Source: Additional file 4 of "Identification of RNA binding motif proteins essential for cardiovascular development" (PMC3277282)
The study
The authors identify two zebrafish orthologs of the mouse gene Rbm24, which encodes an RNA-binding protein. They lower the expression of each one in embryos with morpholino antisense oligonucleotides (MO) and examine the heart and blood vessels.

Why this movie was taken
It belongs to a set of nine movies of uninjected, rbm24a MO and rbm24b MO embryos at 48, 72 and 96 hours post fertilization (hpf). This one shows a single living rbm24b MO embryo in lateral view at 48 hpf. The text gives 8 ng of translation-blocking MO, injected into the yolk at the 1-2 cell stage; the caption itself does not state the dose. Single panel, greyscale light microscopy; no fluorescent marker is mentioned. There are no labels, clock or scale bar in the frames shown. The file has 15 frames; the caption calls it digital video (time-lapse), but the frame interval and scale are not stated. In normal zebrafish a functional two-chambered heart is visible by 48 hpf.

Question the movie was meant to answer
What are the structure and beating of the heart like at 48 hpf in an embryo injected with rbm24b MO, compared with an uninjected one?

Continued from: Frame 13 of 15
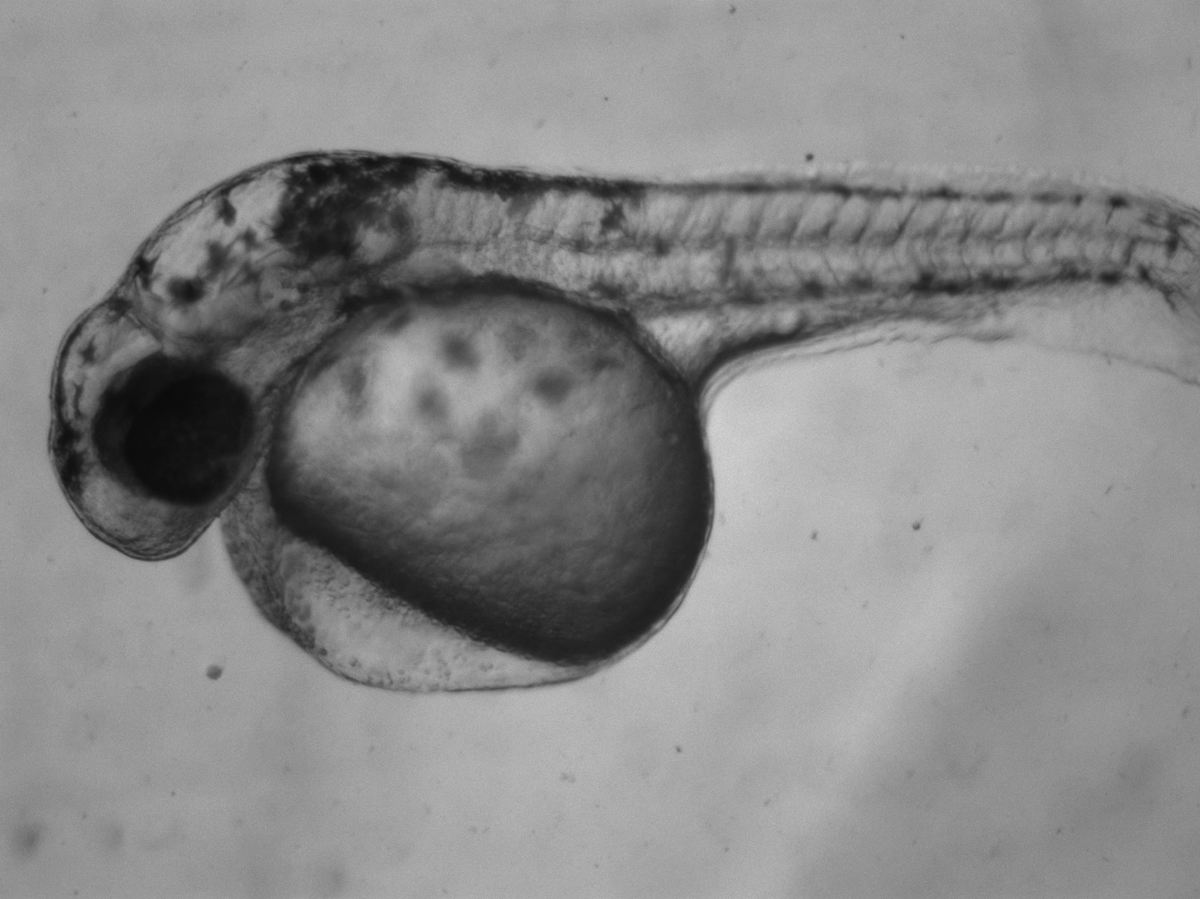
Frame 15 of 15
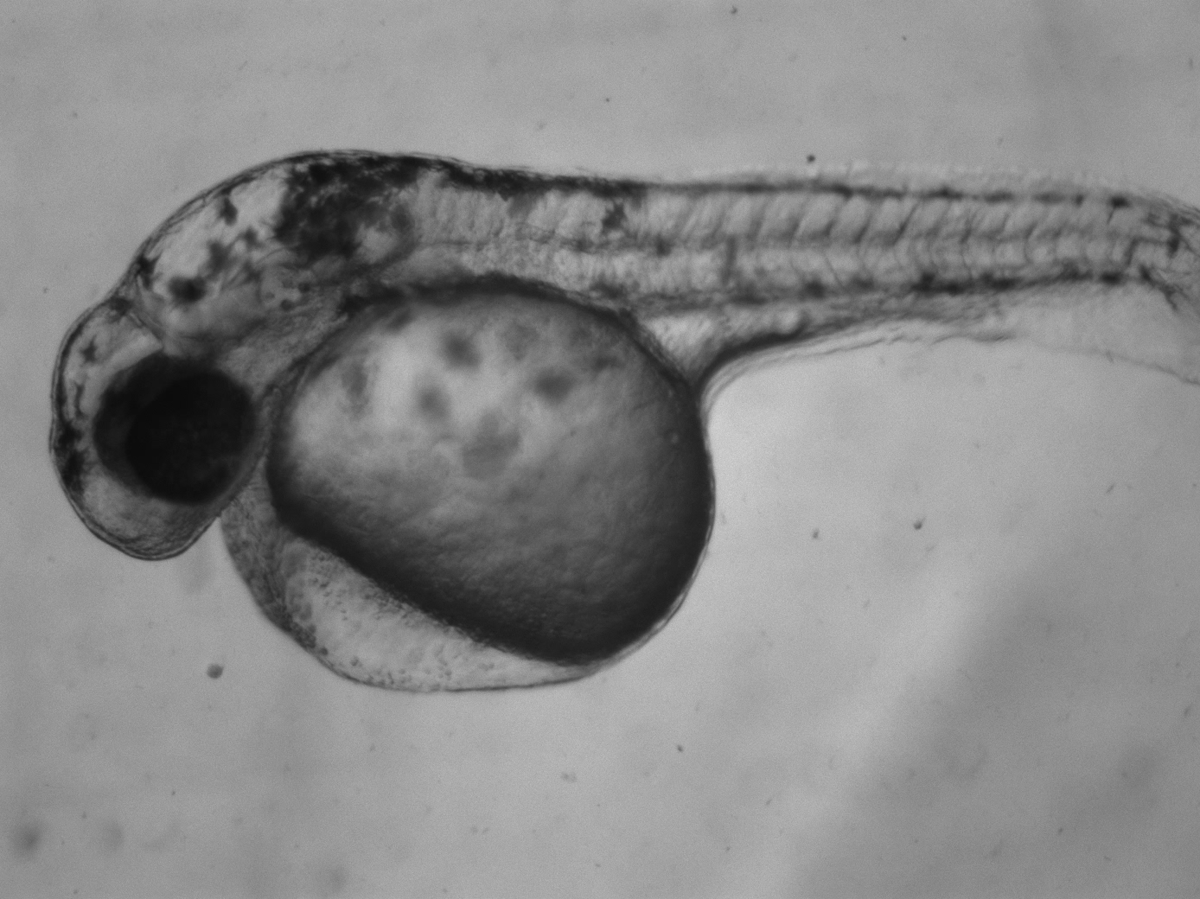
The heart is still beating as the recording ends. The chamber edge was drawn up the gap between eye and yolk and sharp in the previous frame, and is lower and blurred now. The blood cells beside the yolk were strongly rearranged as the edge rose, then mostly held their pattern into this frame, while the yolk melanophores and somites kept theirs within a very slight shared drift.

Across the movie, the embryo therefore shows a repeating chamber movement with venous blood pulsing in step, after rbm24b knockdown. Small dark dots also appear for one frame at a time along two lines below the notochord, where the dorsal aorta and cardinal vein run, so a few blood cells probably reach the trunk. The wall alternates roughly every two frames, but with an unknown interval and possibly several beats missed between frames, this gives no rate. Flow direction and stroke strength are also unresolved, and weak contraction from poorly assembled sarcomeres remains a guess.

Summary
In a 2-day zebrafish, blood returns across the yolk in the common cardinal veins to the atrium, and the ventricle pumps it to the gill arches and aorta. Contraction needs ordered sarcomeres, which depend on Rbm24 in other work (PMC5359592). In this rbm24b MO embryo, the pigmented eye, melanophores and regular somites show that development has not grossly arrested (frame 1). A broad translucent space lies between the front of the yolk and the ventral body wall, and its outline stays essentially constant through frame 15.

The heart beats. In the gap between eye and yolk, the curved edge of a chamber is sharp in frames 1, 3, 5, 7 and 9 and blurred or lost in frames 2, 4, 6 and 8. It then plainly withdraws in frames 10 and 12 and returns in frames 11 and 13, over a little under a tenth of the eye's diameter. Granules beside the yolk, probably blood cells, move in step: they keep their pattern within the frame pairs 1-2, 3-4, 5-6, 7-8 and 12-13, and are rearranged between 2 and 3, 4 and 5, 6 and 7, 8 and 9, 11 and 12, and 13 and 14. The embryo's slow drift does not follow this rhythm. Elapsed time is unknown.

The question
The movie answers the question partly. For beating, a chamber wall moves repeatedly and venous blood pulses with it, so contraction persists. The cycle looks about two frames long at this sampling, but beats may be missed between frames, so rate and regularity stay unresolved, as do flow direction and stroke strength. A few blood cells probably pass along the trunk vessels. For structure, only the lower end of one chamber shows, so atrium and ventricle cannot be told apart and looping cannot be judged.

In the uninjected 48 hpf embryo of the same set, a rounded chamber full of blood is openly visible, changes size from frame to frame, and dense blood streams through the trunk vessels. Against it, this morphant's ventral space is roughly twice as deep relative to the eye, its visible chamber is small and hidden, and its trunk traffic is sparse. Oedema with reduced circulation is therefore likely, but with one embryo of each, in different orientations, a cause in weak contraction is not shown.

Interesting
Venous blood stops and goes instead of streaming. Around frames 9 to 11 the resting and moving intervals lose their alternation and then resume with the pairs shifted by one frame, as expected if the beat period does not quite match the frame interval. Confidence is fairly high for the pulsing and low for any true rate. High-speed filming with a gata1:dsRed line would give rate, direction and stroke volume.

The yolk is large and round and the pigment sparser than in the uninjected embryo, and the eye looks smaller. This could reflect delay, an injection effect or a role for rbm24b. The appearance is clear, its cause is not. Mismatch-MO siblings, mRNA rescue and an rbm24b mutant would separate these.

Granules along the outer wall of the ventral space stay put while those beside the yolk are rearranged. They may be blood cells lodged outside the flow, or cells of the wall itself. Confidence that they are stationary is high, their identity is open. An endothelial reporter with gata1:dsRed would identify them.

The somites have clear boundaries and no twitch appears, although most rbm24b morphants had somite defects at 24 hpf in other work (82% at 8 ng, PMC4149414). This embryo may be mildly affected there, or the defect may lie in muscle fibres not resolved here, and anaesthesia could explain the stillness. Confidence in a muscle defect is very low. Touch-response tests and alpha-actinin staining of trunk and heart would check sarcomeres in both.

